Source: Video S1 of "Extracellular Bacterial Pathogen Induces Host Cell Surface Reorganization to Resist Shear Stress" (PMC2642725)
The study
The authors grow the bacterium Neisseria meningitidis on cultured human cells and apply controlled liquid flow, to study how bacterial microcolonies on a cell surface behave under mechanical forces like those of the bloodstream, and which host and bacterial factors matter.

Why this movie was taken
It is the wild-type (WT), untreated condition, for comparison with other conditions filmed in the same way. A confluent layer of human endothelial cells (HUVEC in the methods) on a glass slide was infected for 3 h with bacteria expressing GFP and placed in a laminar flow chamber. Unbound bacteria were removed at low shear stress (0.04 dynes/cm2), then shear stress was raised to 10 dynes/cm2. Single panel, greyscale fluorescence: bright signal is GFP in bacteria; the host cells are not labelled. The microcolony followed is described as of average size. The printed arrow and label mark when the higher flow is on and its direction (towards the top). Time-lapse, played 20 times faster than real time; real duration 1 min. No scale bar; scale of this cropped view not given.

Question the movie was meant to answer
What happens, if anything, to a wild-type microcolony on endothelial cells when shear stress is raised?

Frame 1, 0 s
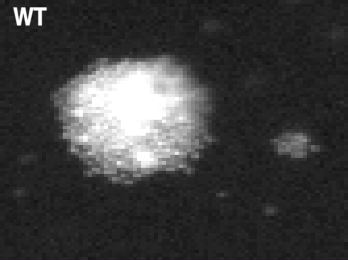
Neisseria meningitidis has multiplied on a sheet of human endothelial cells for 3 h and built a compact microcolony on their surface. In other work, type IV pili attach these diplococci to the host cell and hold them to one another, and the endothelial cell beneath responds by sending out membrane protrusions between the bacteria, backed by a cortical plaque of actin and ezrin. Only the bacteria carry GFP here, so neither the pili nor this host response can be seen; the unlabelled endothelium is the dark surround.

In the bloodstream, such a colony must withstand drag. Raising shear will test two sets of bonds: those anchoring bacteria to the host and those joining bacterium to bacterium, which matter most for cells stacked away from the endothelial surface.

For now the colony is intact and roughly rounded, and no arrow marks the higher flow yet. Its GFP signal saturates in the middle and fades to a grainy rim, which suggests bacteria piled several layers deep over the centre and thinner at the edge, though clipping hides the true height. A much smaller aggregate sits beside it, and the few faint specks are probably single bacteria or pairs, some perhaps out of focus.

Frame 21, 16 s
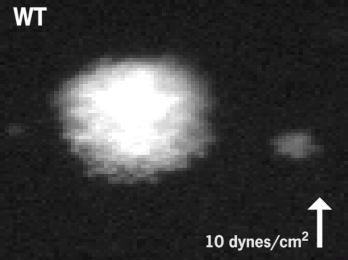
The microcolony is holding at this first look under the raised shear: the arrow marks 10 dynes/cm2, 250 times the washing stress, yet the colony has neither slid downstream nor trailed a tail of cells, and its outline is nearly the same. The small neighbouring aggregate also stays put, so even a small cluster is anchored well enough to resist so far. Both sets of bonds, to the endothelium and between bacteria, therefore seem to bear the load. Type IV pili and host protrusions are probably sharing it, though neither is visible.

How long the load has acted is unsure. Until now the movie has repeated its opening image, with the arrow added at about 7 s, so only the latest view tests resistance.

Five of the faint specks have gone, and another has appeared beside the colony. The view is defocused, which smooths the grain and probably widens the saturated centre. But blur spreads light without removing it: the small aggregate keeps nearly all its signal, while these specks keep none. Flow has therefore probably carried off loosely held or unbound bacteria. A sixth speck, downstream of the small aggregate, leaves a faint trace and so may be attached.

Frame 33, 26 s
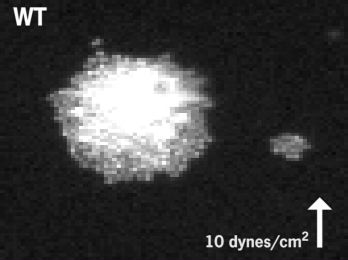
The microcolony still resists the raised flow as one cohesive unit. A small dark pocket inside it, perhaps a gap with few bacteria, keeps its place relative to the edges from 19 s on. That argues against both sliding over the endothelium and large internal shearing. Bonds between bacteria thus appear to hold the colony together as well as those to the host.

The main change is at the downstream edge. A bacterium or tiny clump, absent at 16 s, sits apart from the colony there from 19 to 24 s, so it was either drawn off the rim or caught while drifting past. By 26 s that spot is empty and a speck of similar brightness lies much closer, nearly joined to the rim. If it is the same one, it moved against the flow, possibly reeled in by retracting type IV pili. Alternatively, flow removed the first while another was drawn out from the rim.

Sharp grain has returned, but the five lost specks have not, which supports their removal by the flow. The speck downstream of the small aggregate sharpens in its old place, so at least some single bacteria or pairs are held firmly enough to stay.

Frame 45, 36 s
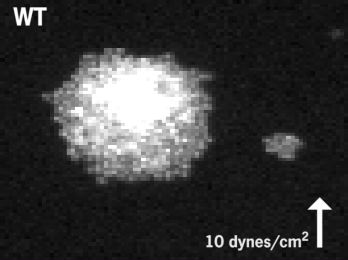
The microcolony still holds under sustained drag, and bacteria at its edges move in ways flow alone would not produce. The speck just off the downstream rim draws in by 29 s and is part of a broader, blunter edge by 34 to 36 s. This inward, against-flow movement favours recapture by retracting type IV pili over the earlier alternative of a cell being drawn out, although the rim also grows out to meet it.

The small aggregate creeps steadily toward the colony, across the flow rather than along it, while the colony's internal pocket barely moves. Drag therefore did not drive it; pilus-powered crawling or movement of the endothelial surface beneath could have. The aggregate is anchored, but not immobile.

The colony is also starting to yield slightly. Its saturated core shrinks on the upstream side and the downstream front edges outward, while the upstream edge stays put; the footprint is about 5% larger than at 26 s. The unsaturated aggregate keeps its brightness and the grain stays sharp, so bleaching and focus drift explain this poorly, and seconds are too short for growth. Upper layers are probably spreading downstream, with no bacteria seen leaving.

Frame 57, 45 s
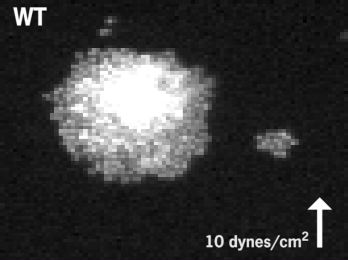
The microcolony stays whole and anchored but is creeping with the flow. Its downstream front has advanced by about 2% of the colony's length since 36 s and the internal pocket has shifted downstream by a similar amount, while the upstream edge has not moved. The upstream part dims as the downstream part brightens. Bacteria are therefore probably being displaced downstream within the mass, as in a soft material held at its base, without breaking their bonds.

Single bacteria or pairs also appear just downstream. One speck shows at 41 s and keeps nearly the same place through 45 s, when a second sits between it and the rim. At this shear a free cell would cross the view almost at once, so both must be held, by the endothelium or by unseen tethers to the colony. They probably came off the downstream rim, where a small bulge at 44 s has gone by 45 s, and were caught again; capture of cells drifting from upstream is also possible. Any such loss is tiny.

The small aggregate keeps creeping toward the colony, mostly across the flow, while a faint distant speck moves the opposite way. That argues against stage drift and favours independent, probably pilus-driven, crawling, though local endothelial movement remains possible.

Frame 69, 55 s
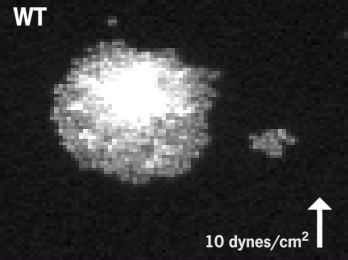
The microcolony ends nearly a minute of observation whole and anchored, so its bonds to the endothelium and between bacteria have held against sustained drag. It is deforming slowly all the same. The upstream edge is where it was, but the downstream front has moved out further and the internal pocket now lies about 5% of the colony's length downstream of its place at 26 s.

The rim stays dynamic. The nearer downstream bacterium has left its spot by 48 s, when a similar speck touches the rim; by 53 to 55 s the edge there bulges outward. If these are the same cell, it moved back against the flow, again fitting retraction of type IV pili; a rim cell pushing outward could look similar. The farther bacterium stays held in place.

On one flank, a projection present until 50 s is gone by 53 s, probably through local rearrangement by pili. On the opposite side the downstream shoulder swells, with a projection on it by 55 s. That swelling is part of the same downstream creep, not a tail of cells being stripped away.

The small aggregate lengthens, its leading edge still advancing toward the colony across the flow, which suggests internal rearrangement and not just passive carriage by the endothelium.

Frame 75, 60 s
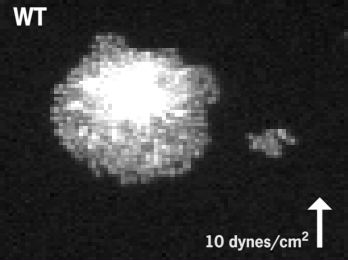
The microcolony finishes the minute at 10 dynes/cm2 intact and anchored, and it appears to take back its last downstream straggler. The bacterium held beyond the rim has left its spot by 58 s, when similar specks lie just off the edge; by 60 s they are continuous with a broadened bulge. If it is the same cell, it moved against the flow, again fitting type IV pilus retraction. The rim also advances downstream to meet it, so drag may be drawing some cells out, but they stay attached.

The pointed flank projection becomes a rounded lobe. Since 26 s the upstream edge has stayed fixed, while most of the downstream front has advanced by about 6% of the colony's length, the bulge further still, and the pocket by about 5%. The colony thus yields slowly, like a viscous or viscoelastic mass held at its base.

The small aggregate has hardly moved since 55 s. Its far end followed until 45 s and then nearly stopped, while the leading end kept reaching toward the colony. It has therefore both travelled, about half its own length, and stretched; the stretch points to bacterial rearrangement, but the travel could be crawling or carriage by the endothelium.

The movie cannot apportion resistance between pili and the unlabelled host protrusions; the comparison conditions must do that.

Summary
Neisseria meningitidis that have multiplied on endothelial cells form a microcolony held by bonds to the host and between bacteria. In other work, type IV pili supply much of both, and host membrane protrusions reinforce them (PMC6202395); neither is labelled here. At 0 s the colony is compact. By 16 s, under 10 dynes/cm2, five faint specks around it have gone for good, probably loosely held bacteria washed away. The colony neither slides nor breaks apart, but it slowly yields. From 26 to 60 s its upstream edge stays fixed while most of the downstream front advances by about 6% of its length, a local bulge goes further, and the internal pocket shifts about 5% downstream. The footprint grows by about 12%. The edge also keeps rearranging: a bacterium or small clump beyond the downstream rim from 19 to 24 s appears to rejoin by 29 to 36 s, and others that appear from 41 s are continuous with the bulge by 60 s. The small aggregate moves toward the colony, across the flow, by about half its own length. The bonds therefore seem strong collectively but remodel locally.

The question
When shear is raised, this wild-type microcolony stays attached and cohesive for the rest of the minute, with a slow, limited stretch downstream. The small aggregate is also retained. The exact loading time is uncertain, because the opening image is repeated until 16 s. In the companion movies, with one colony each, the outcome differs. On cells treated with MβCD, which removes cholesterol, the colony is pulled into a broad downstream tail from 24 s. The pilV colony thins and loses about 40% of its footprint. In other work pilV bacteria still aggregate and adhere to endothelial cells but do not reshape the host membrane (PMC4195755). The contrast therefore fits a large role for the host membrane response, though GFP alone cannot show it. The answer is clear for one average-sized colony over this period, and only partial for wild-type colonies in general or longer exposure.

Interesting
First, the colony stretches downstream over tens of seconds while its upstream edge holds. The displacement is clear; the mechanism is not. It could be viscous or viscoelastic creep under drag, or edge cells spreading by their own pili. Switching the flow off and watching for recoil, with photoconverted patches tracked in three dimensions, would separate these. In a model of gonococcal colonies, pilus-linked aggregates behave like liquids and, as in experiments, cells are most motile at the edge (PMC8132470).

Second, bacteria downstream of the colony seem to return against the flow (24 to 36 s and 45 to 60 s). This could be recapture by retracting pili, limiting loss. Confidence is moderate to low, because cell identity is uncertain and the rim also advances. Faster imaging with labelled pili, and a retraction-deficient pilT mutant, would test it.

Third, the small aggregate moves across the flow while a faint distant speck moves the opposite way. The movement is clear; its cause is not. Pilus-driven crawling could bring aggregates together, but moving endothelium could carry them. Labelling host membrane and repeating with the pilT mutant, or without flow, would separate these.

